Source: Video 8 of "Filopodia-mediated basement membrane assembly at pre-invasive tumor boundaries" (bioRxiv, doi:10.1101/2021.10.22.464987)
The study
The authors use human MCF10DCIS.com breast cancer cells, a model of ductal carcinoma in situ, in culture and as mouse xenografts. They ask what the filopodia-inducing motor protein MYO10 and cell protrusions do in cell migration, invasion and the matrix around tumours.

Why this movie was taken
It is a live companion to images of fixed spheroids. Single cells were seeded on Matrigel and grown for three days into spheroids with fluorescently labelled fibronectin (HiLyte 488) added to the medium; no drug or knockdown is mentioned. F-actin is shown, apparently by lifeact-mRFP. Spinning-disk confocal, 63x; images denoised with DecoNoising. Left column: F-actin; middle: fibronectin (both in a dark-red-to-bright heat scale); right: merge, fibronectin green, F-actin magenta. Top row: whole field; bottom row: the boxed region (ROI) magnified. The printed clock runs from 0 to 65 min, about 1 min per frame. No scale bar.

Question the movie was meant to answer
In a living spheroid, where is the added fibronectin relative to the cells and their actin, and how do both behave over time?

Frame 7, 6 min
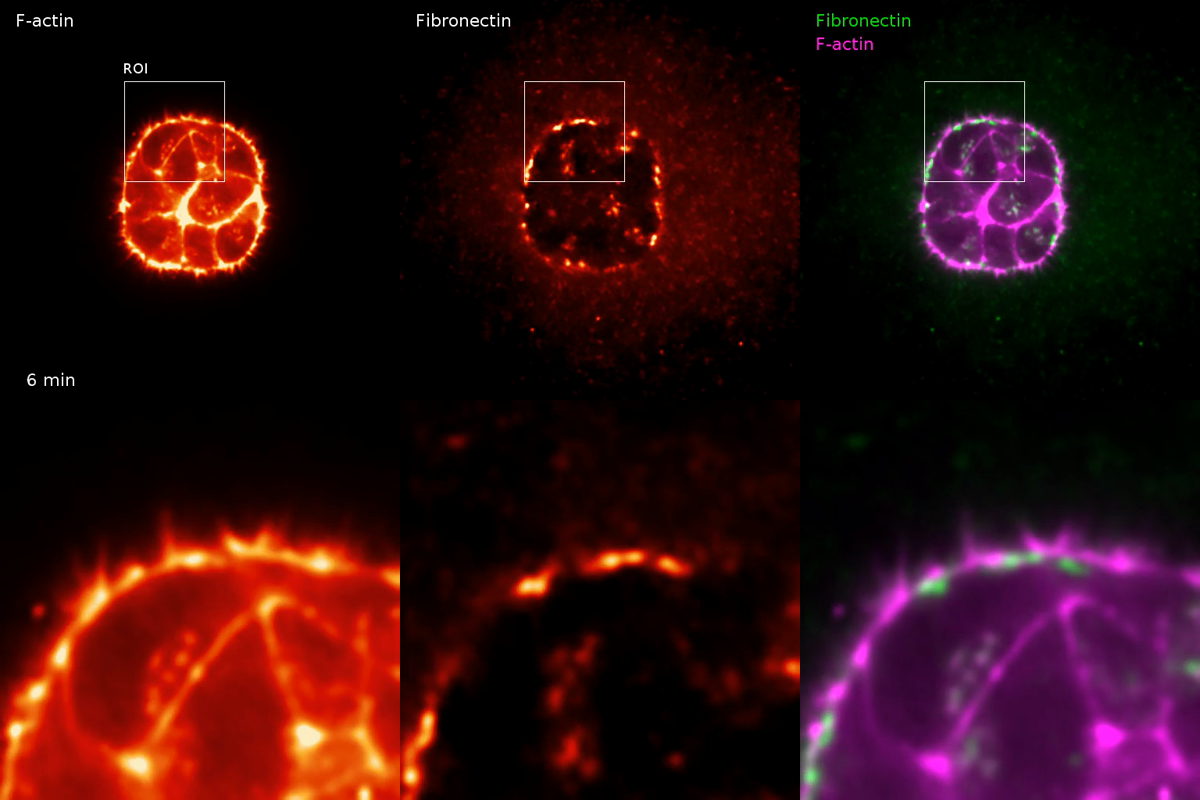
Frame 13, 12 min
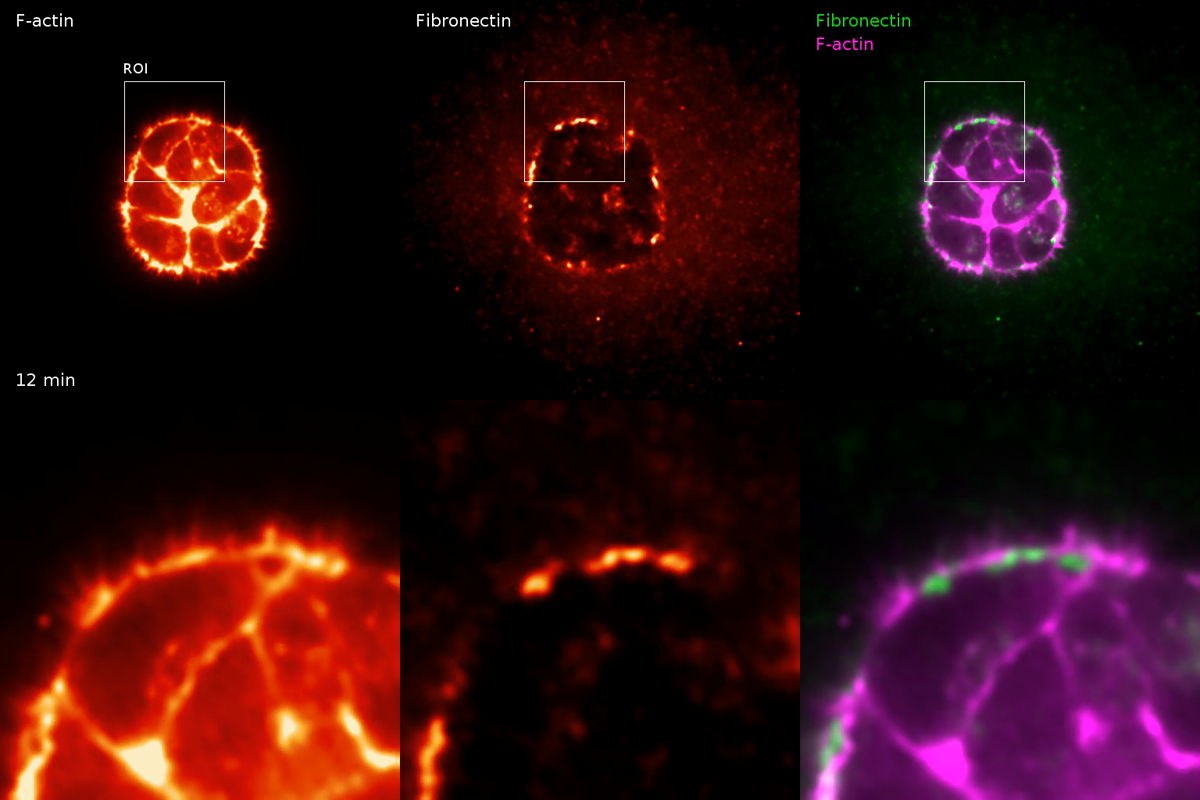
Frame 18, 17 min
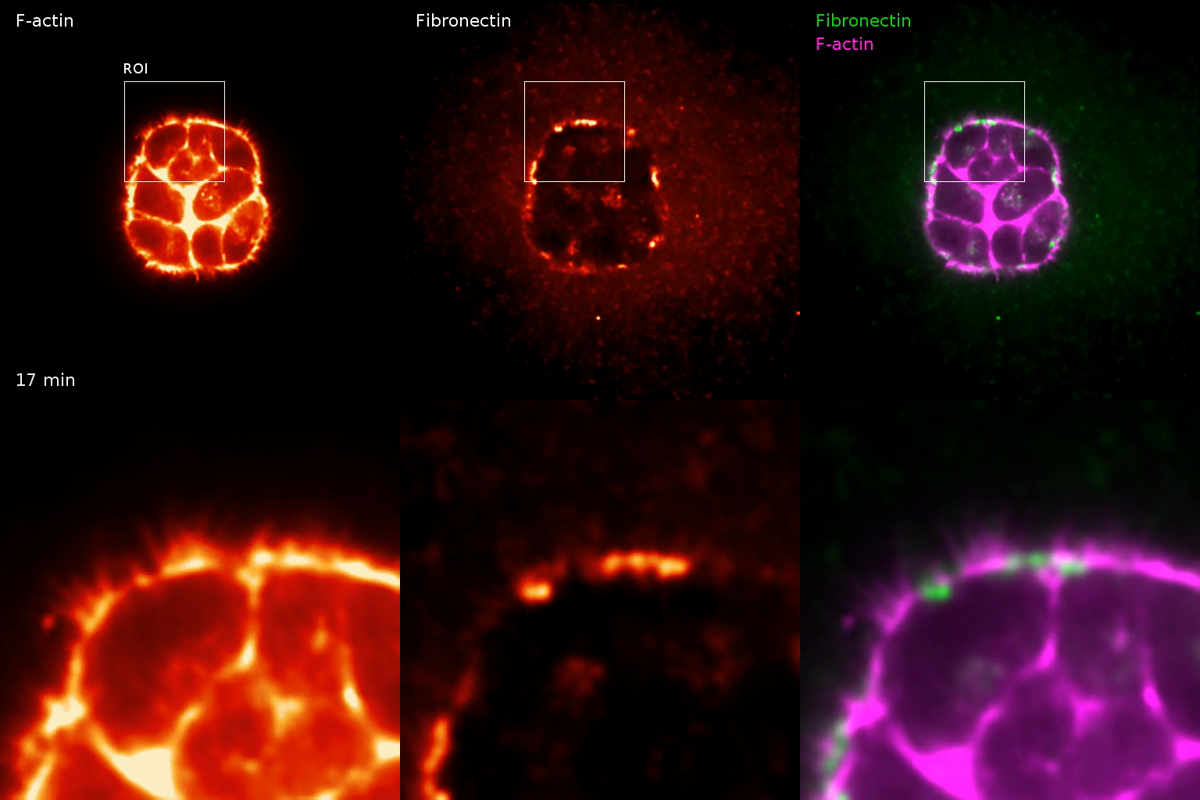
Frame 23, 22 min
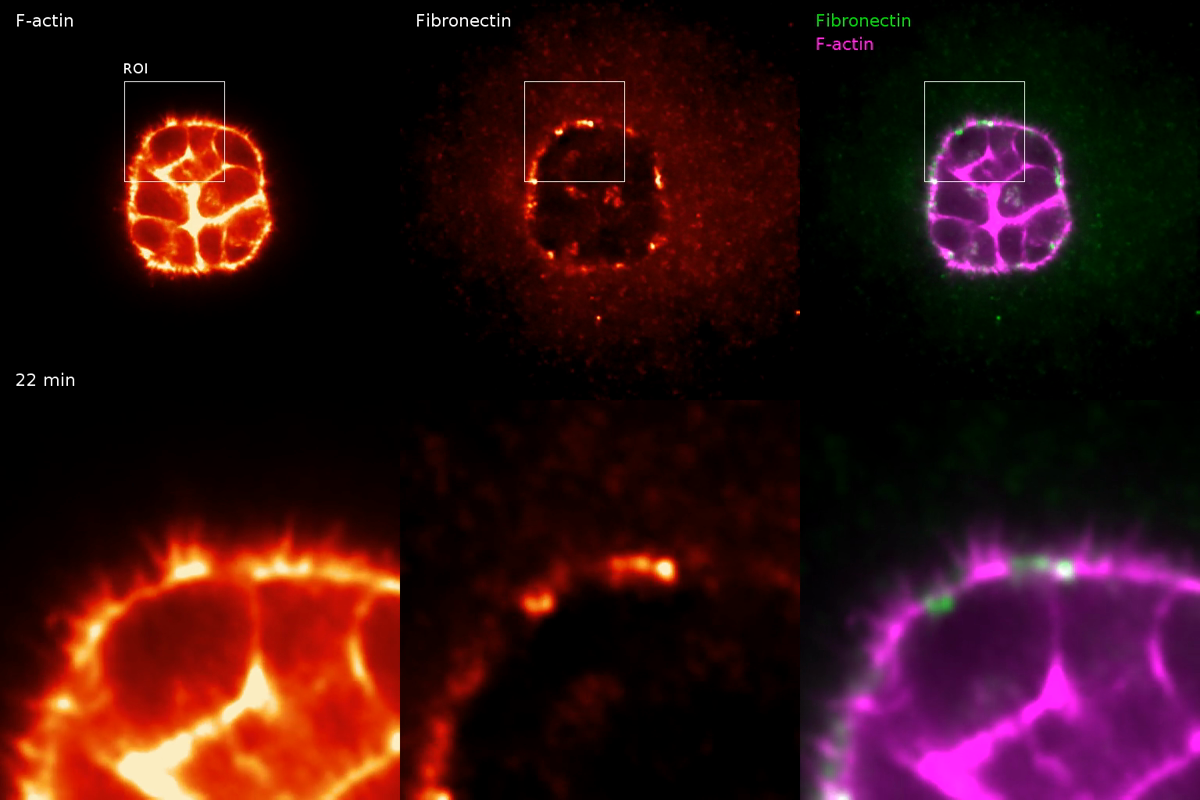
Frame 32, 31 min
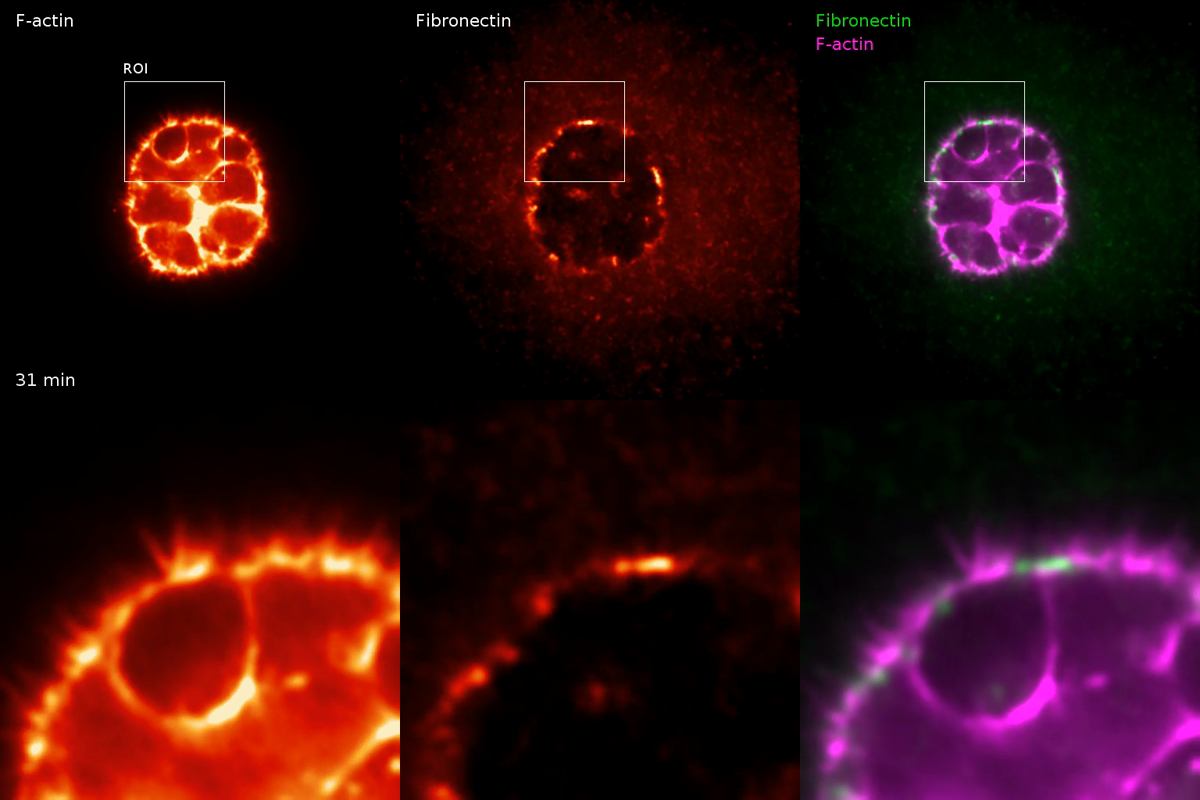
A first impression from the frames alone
The junction draws inward while one gel speck stays in view, so this contact change is probably real. Seen: the wedge-shaped cell loses its contact near the surface, the flanking cells' shared border lengthens and the junction moves inward between about 12 and 22 min. Over most of that time the same gel speck stays visible at one place, sharpest near 17 min. Inference: the depth change in this interval is therefore limited, making this the part of the movie where contact movement is best separated from focal drift. It resembles a neighbour exchange in which a cell leaves the outer layer in this plane.

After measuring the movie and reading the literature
Cells swap neighbours, in one optical slice
In one optical slice of one living breast-cancer spheroid, a wedge-shaped cell lost its contact with the cell above it while its two flanking cells met and formed a growing shared border; focus drift alone is unlikely to explain it, but a single slice cannot show whether the cells truly swapped neighbours or the spheroid rolled through the slice.

The deciding test, tracking these cells through depth over time, cannot be run on a single-plane movie. Out-of-plane rolling was not measured, and vertex swaps were not counted in the fixed stack.

What is seen is one event in one spheroid. The junction's depth below the surface grows from 75 to 117 ROI pixels over frames 10-23, while a gel speck holds its position within about a pixel and stays above half-maximum in frames 9-26. The first reader's account needs correcting. The wedge cell's apex is already under the cortex in frame 1. Its edge with the cell above shrinks from 37 to 4-9 pixels by frames 5-7, forms a near four-way vertex, and is replaced by a roughly perpendicular border between the flanking cells, which grows to 94 pixels by frame 20. In section this is a T1-like swap. It starts before the reader's window, though a second gel speck spans it.

The gel is an imperfect reference: different specks come and go through the movie, suggesting slow axial drift. Calibrated against a fixed stack, where most gel specks last 2-4 slices, the live change is too large for drift alone. Actin correlation falls to 0.14-0.23 live against 0.43-0.55 over three fixed slices, and membrane displacement stays larger live when flow steps are matched and rotation is removed. The two preparations differ and scales are inferred, so this is strong but not absolute.

A still gel does not mean a still spheroid. By frame 27 the interior had turned about 11 degrees while the fibronectin rim turned 0.3 and the gel none. The amount varies with method, 7 to 16 degrees over the speck's life, and the turn is not rigid. A rolling component of similar size, inferred only, could carry tilted borders through the slice; the wedge's brightening fits that without proving it.

A similar enclosure of a top cell occurs in one of two spheroids in Video 7. That spheroid shows little net in-plane rotation, which favours rearrangement somewhat, but it too is one plane.

The source shows rotation and cell tracks (Fig. 6A) and the fixed matrix layer (Figs 6B-C, 7A-B), but in the parts read no contact exchange. Nearest opened papers report rotation or fluid motion in spheroids. Cell motion relative to the gel is supported; three-dimensional exchange or departure from the outer layer is not established.

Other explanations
1. Genuine 3D neighbour exchange: about 33%. For: clean shrink, near four-way vertex, roughly perpendicular growth; motion exceeds the focus bound; and the Video 7 event occurs in the spheroid with little net in-plane rotation (cumulative -4 to about +2 deg over frames 15-33, against 16 to 45 deg in its rotating neighbour). Against: one plane; wedge interior brightens; other cell profiles also change; rolling not measured in either movie.
2. Pure focal drift past a tilted or scutoid-like static border: about 5-10%. For: successive gel specks show drift; static packing can change neighbours with depth (abstract); not tested by counting swaps in Video 9. Against: interior turns while gel and rim do not; change exceeds that of the calibrated stack. The calibration compares fixed, multi-cell, differently scaled spheroids of unstated z-step with a nonlinear live display.
3. Speck carried axially with the spheroid: unlikely, but axial motion is not testable; lateral position is fixed.
4. Denoising/display artefact: unlikely to create the ordered edge change, but could sharpen faint edges; the vertex at frames 5-7 is near resolution.
5. Division or death: no mitotic figure or fragments seen; not excluded out of plane.

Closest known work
Nearest opened: source preprint 10.1101/2021.10.22.464987 (passages): same spheroids, rotation and irregular cell tracks; contact exchange not described. 
PMC10039078 (passages): rotating spherical tissues with velocity waves, i.e. departures from rigid rotation; passages returned do not describe a vertex swap. 
PMC12442610 (passages): says RAB5A-expressing breast spheroids rotate persistently and 2D layers show local rearrangements; differs in RAB5A induction and no single junction followed. 
PMC6063940 scutoids (abstract only): neighbour change along cell depth in curved epithelia; this is the section rival. 
Wang et al. 2013 (cited by source) could not be opened under the id tried, PMC3538193; PMC12129127 also unavailable. 
Left as new: one followed vertex swap in a DCIS spheroid section with a gel reference. Ten searches found no closer paper, which is not proof of absence.

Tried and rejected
Speck brightness as an absolute depth gauge: rejected (nonlinear colours, unknown pixel and z-step); replaced by slices per speck in Video 9. Fixed-box wedge brightness: only suggestive. Darkest-patch tracking failed after frame 13 (jumped to the left cell). Rotation with an off-centre origin was replaced by a centred one with a positive control. Concern that 17 chained flow steps inflate live motion against 4 slices: tested and not so. Removing a rigid 16 deg rotation lowered the median only from 2.5-2.6 to 2.1-2.2 um and raised the 90th percentile, so the rotation is not rigid. Automatic vertex refinement is unreliable at frames 4-7.

